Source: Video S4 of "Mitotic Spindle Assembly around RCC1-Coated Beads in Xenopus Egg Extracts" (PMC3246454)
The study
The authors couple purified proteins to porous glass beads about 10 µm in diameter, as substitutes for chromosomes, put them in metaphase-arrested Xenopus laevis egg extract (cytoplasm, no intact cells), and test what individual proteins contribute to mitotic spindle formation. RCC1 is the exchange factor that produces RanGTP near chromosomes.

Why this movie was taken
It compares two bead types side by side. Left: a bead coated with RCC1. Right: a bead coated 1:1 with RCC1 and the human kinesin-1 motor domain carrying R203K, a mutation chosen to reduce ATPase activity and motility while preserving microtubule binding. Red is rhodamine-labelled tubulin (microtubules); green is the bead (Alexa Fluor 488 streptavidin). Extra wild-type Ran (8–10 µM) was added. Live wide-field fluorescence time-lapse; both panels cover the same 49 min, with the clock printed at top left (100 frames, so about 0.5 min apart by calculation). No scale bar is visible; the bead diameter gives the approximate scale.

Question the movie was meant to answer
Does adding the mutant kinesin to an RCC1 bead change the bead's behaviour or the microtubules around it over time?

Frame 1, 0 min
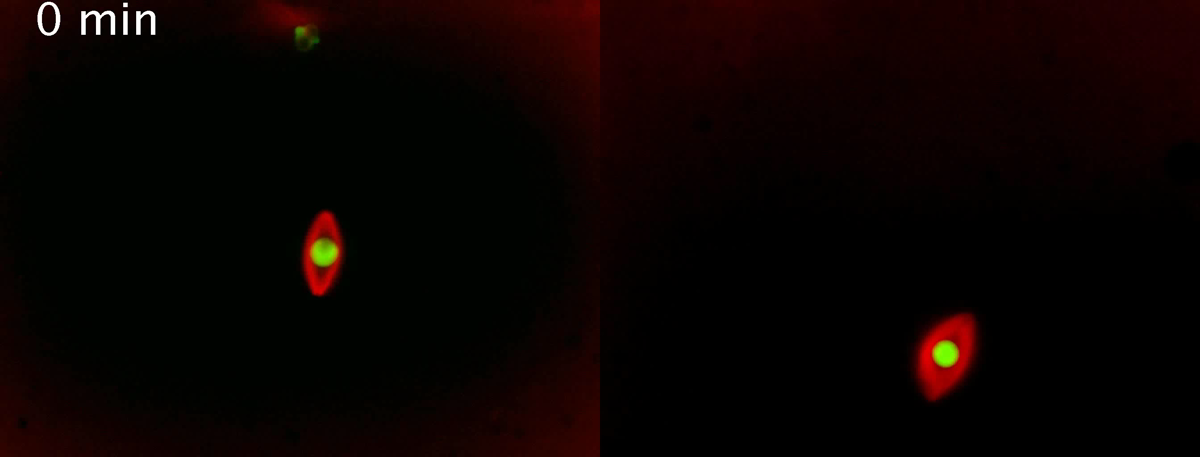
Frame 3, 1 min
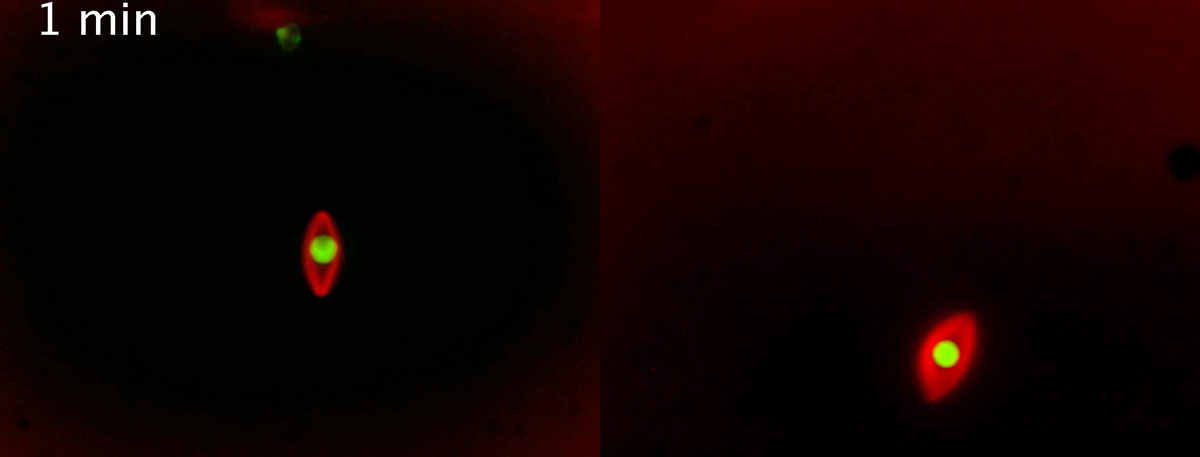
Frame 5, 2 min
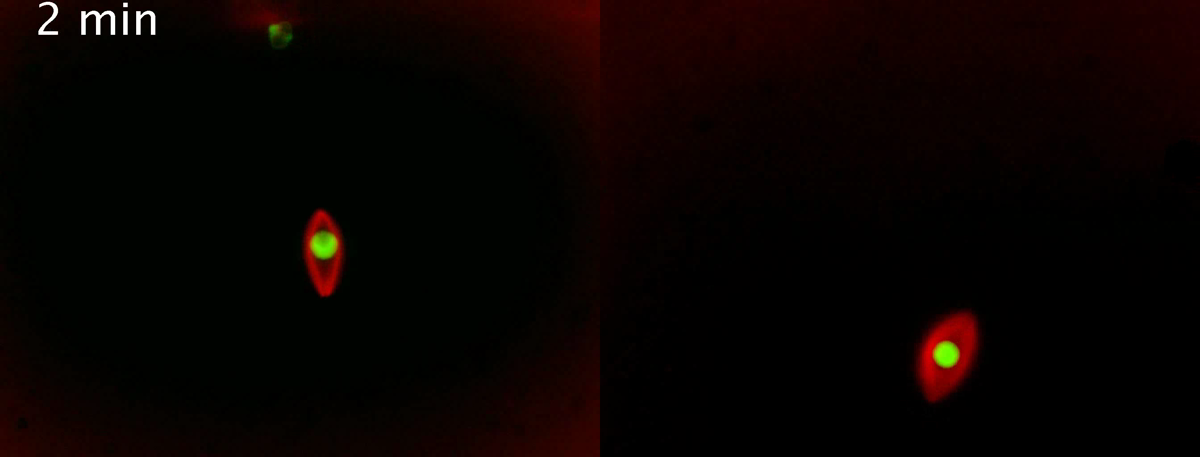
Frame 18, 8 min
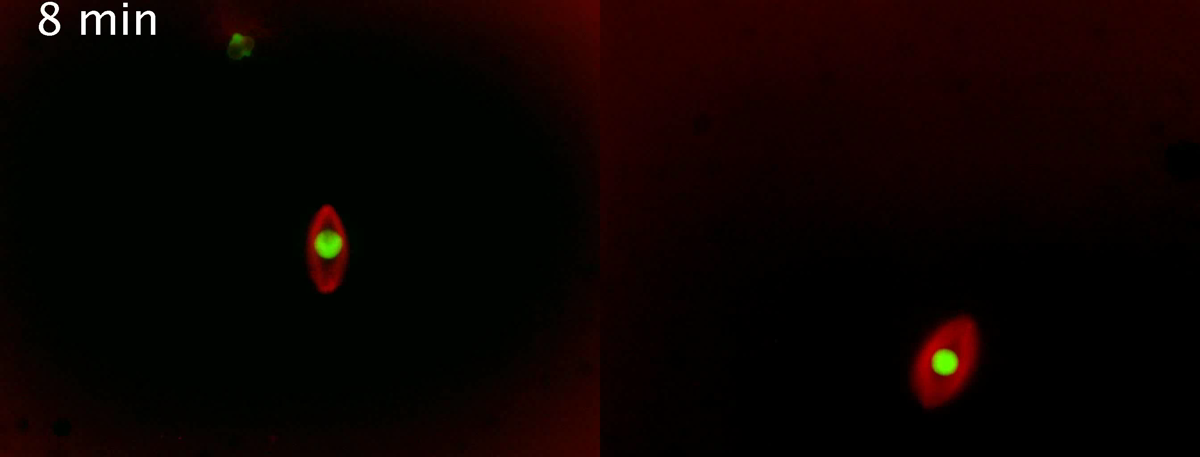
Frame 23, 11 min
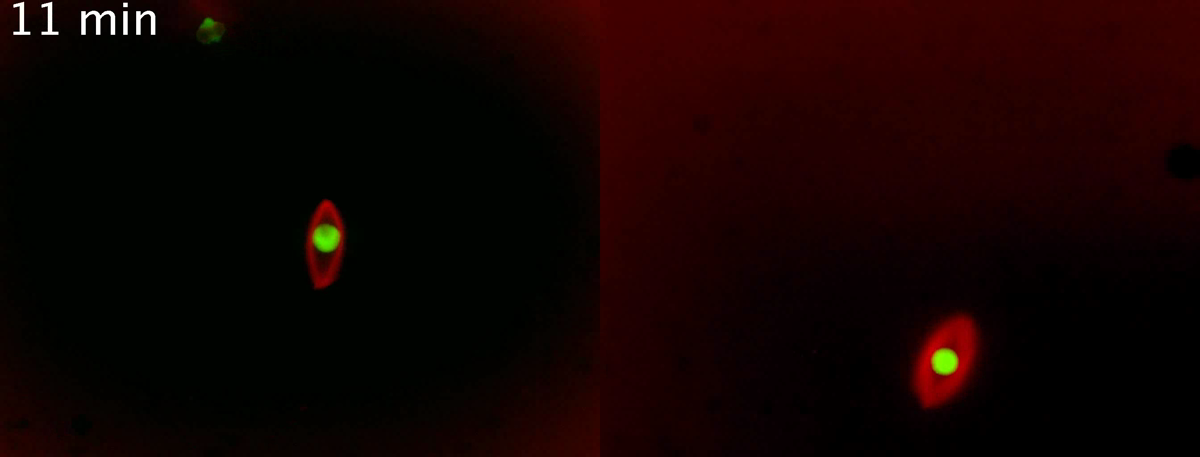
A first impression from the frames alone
RCC1 bead oscillates along its spindle without kinetochores, while the RCC1–kinesin R203K bead stays centred. Seen: the RCC1 bead makes excursions of 3–5 µm and crosses mid-spindle four times, while its poles move much less. The RCC1–kinesin bead stays within about 2 µm of mid-spindle even when its spindle drifts. Inference: poorly motile heads damp sliding by linking the bead to microtubules. That would mean passive attachment is enough to centre a chromosome-like body, without directed walking. One bead per condition, and a fuller array around the kinesin bead from the start, leave confinement and spindle variation open.

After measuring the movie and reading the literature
Weak motor protein stops bead sliding in spindle
In one spindle of each kind, a bead coated with RCC1 alone slid back and forth along its spindle while a bead that also carried a barely moving kinesin stayed near the middle, which is a main published result of the paper the movie comes from.

The tests that could settle the cause are missing: many R203K beads matched for microtubule density and RCC1 load, a non-binding kinesin head, and a direct measure of tethering. What follows rests on one bead of each kind in this movie.

Chromosomes normally sit near the middle of a spindle, and the movie asks what a bead needs to do the same. The first reader's observation is correct. Within its own spindle, the RCC1 bead (1 of 1) ranged from -4.6 to +4.1 µm (SD 2.48) and crossed the middle four times. The R203K bead (1 of 1) had SD 0.77 µm, stayed within 2.1 µm and never crossed. The contrast holds at four thresholds. My earlier count of five crossings was a sign error after a spliced frame.

Some measurements qualify this. The RCC1 spindle turns by 97° and lengthens by about 10 µm, so its poles are not still. Its sliding is irregular and one-sided for 22 min. The R203K bead sits 0.7 µm off-centre and wanders more late on.

Other movies fit but do not replicate R203K. Offset SD as a fraction of spindle length is 0.116 for the RCC1 bead in S1, 0.068 for EB1 in S5 and 0.026 for chromatin, against 0.070 and 0.019 here. The monopolar RCC1 bead in S2 moves away ahead of a microtubule trail.

The favoured explanation is that poorly motile kinesin heads tether the bead so that growing microtubules no longer push it to and fro. Only position is seen; tethering, pushing and the absence of walking are untested. The reader's wider claim, that passive attachment is enough, is not supported: EB1 binds microtubules and the bead still slides, and the authors propose that motor domains provide the best suited attachment. The EB1 bead does calm in its last minutes, to 0.56 µm, below the R203K bead, so chance quiet periods remain possible. The R203K spindle is also relatively wider than its RCC1 neighbour; an RCC1 bead in the wide S1 spindle still slides, which weakens confinement without excluding it.

None of this is new. The abstract states the change from oscillating to stable, the text cites this movie for beads 'stationary like chromatin beads', and Figures 3B and 4B plot the traces. Mouse egg DNA beads without kinetochores were known to hold the equator. The larger late swings of this RCC1 bead are a weak lead, unsteady in time and not repeated in S1 or S5.

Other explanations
1. A fuller or wider array confines the R203K bead (about 0.13). For: fitted width/bead diameter is 2.32, versus 1.48 for the RCC1 bead beside it. Against: the S1 RCC1 bead oscillates with width/bead 2.39, though its dim bead is probably measured too small, which inflates that ratio. Density cannot be matched because display contrast differs between panels.
2. Variation between beads or spindle age (about 0.12). For: N is 1; the paper notes a range of activity, sometimes damped; the EB1 bead calms late. Against: over any 10-min window the R203K SD is at most 0.77 µm (median 0.35), while RCC1 medians are 1.80 (S4) and 5.04 (S1) and EB1 2.34. Individual windows do overlap slightly: the lowest S4 RCC1 window is 0.73. The text implies a scored population (percentage of beads oscillating) but prints no number.
3. Lower RCC1 load at 1:1 coating (about 0.03). Against: RCC1+EB1 beads, also made at 1:1 (Methods), oscillate. RCC1 load was not measured.
4. Tracking, drift or display artefact (about 0.02). Against: the contrast holds at four thresholds and in the spindle's own frame.

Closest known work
Nearest: PMC3246454, the source paper (opened). Same finding, same movie, same explanation, with EB1 and active-kinesin comparisons. What is left as new from this analysis is only numbers: offset SDs and threshold checks.
PMC2664963 (opened at selected passages): over 50 DNA-bead spindles in mouse eggs, beads without kinetochores stay at the equator in metaphase. Same stable position; differs in using chromatin, with no oscillating bead and no added motor.
PMC4742958 (abstract only in checks, not opened): NuSAP depletion lowers chromosome oscillation through the chromokinesin Kid; cells with kinetochores, not beads.
Five searches found no later R203K bead paper.

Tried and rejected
A late -10 µm excursion was a lost faint pole. A fifth crossing at 34.2 min, and the quarter SDs and mean of a check for the RCC1 bead, came from an axis sign flip after the dropped frame; a check replaces them. A steady growth of the RCC1 swings, claimed in my first draft, did not survive this correction. S1 RCC1 micrometre values shift with the bead threshold (SD 5.02 in a check, 4.55), so length-normalised values are used. No period was found for the S4 RCC1 bead by autocorrelation; the same test finds 6.4 min for EB1. Matching of tubulin density between panels was not possible.

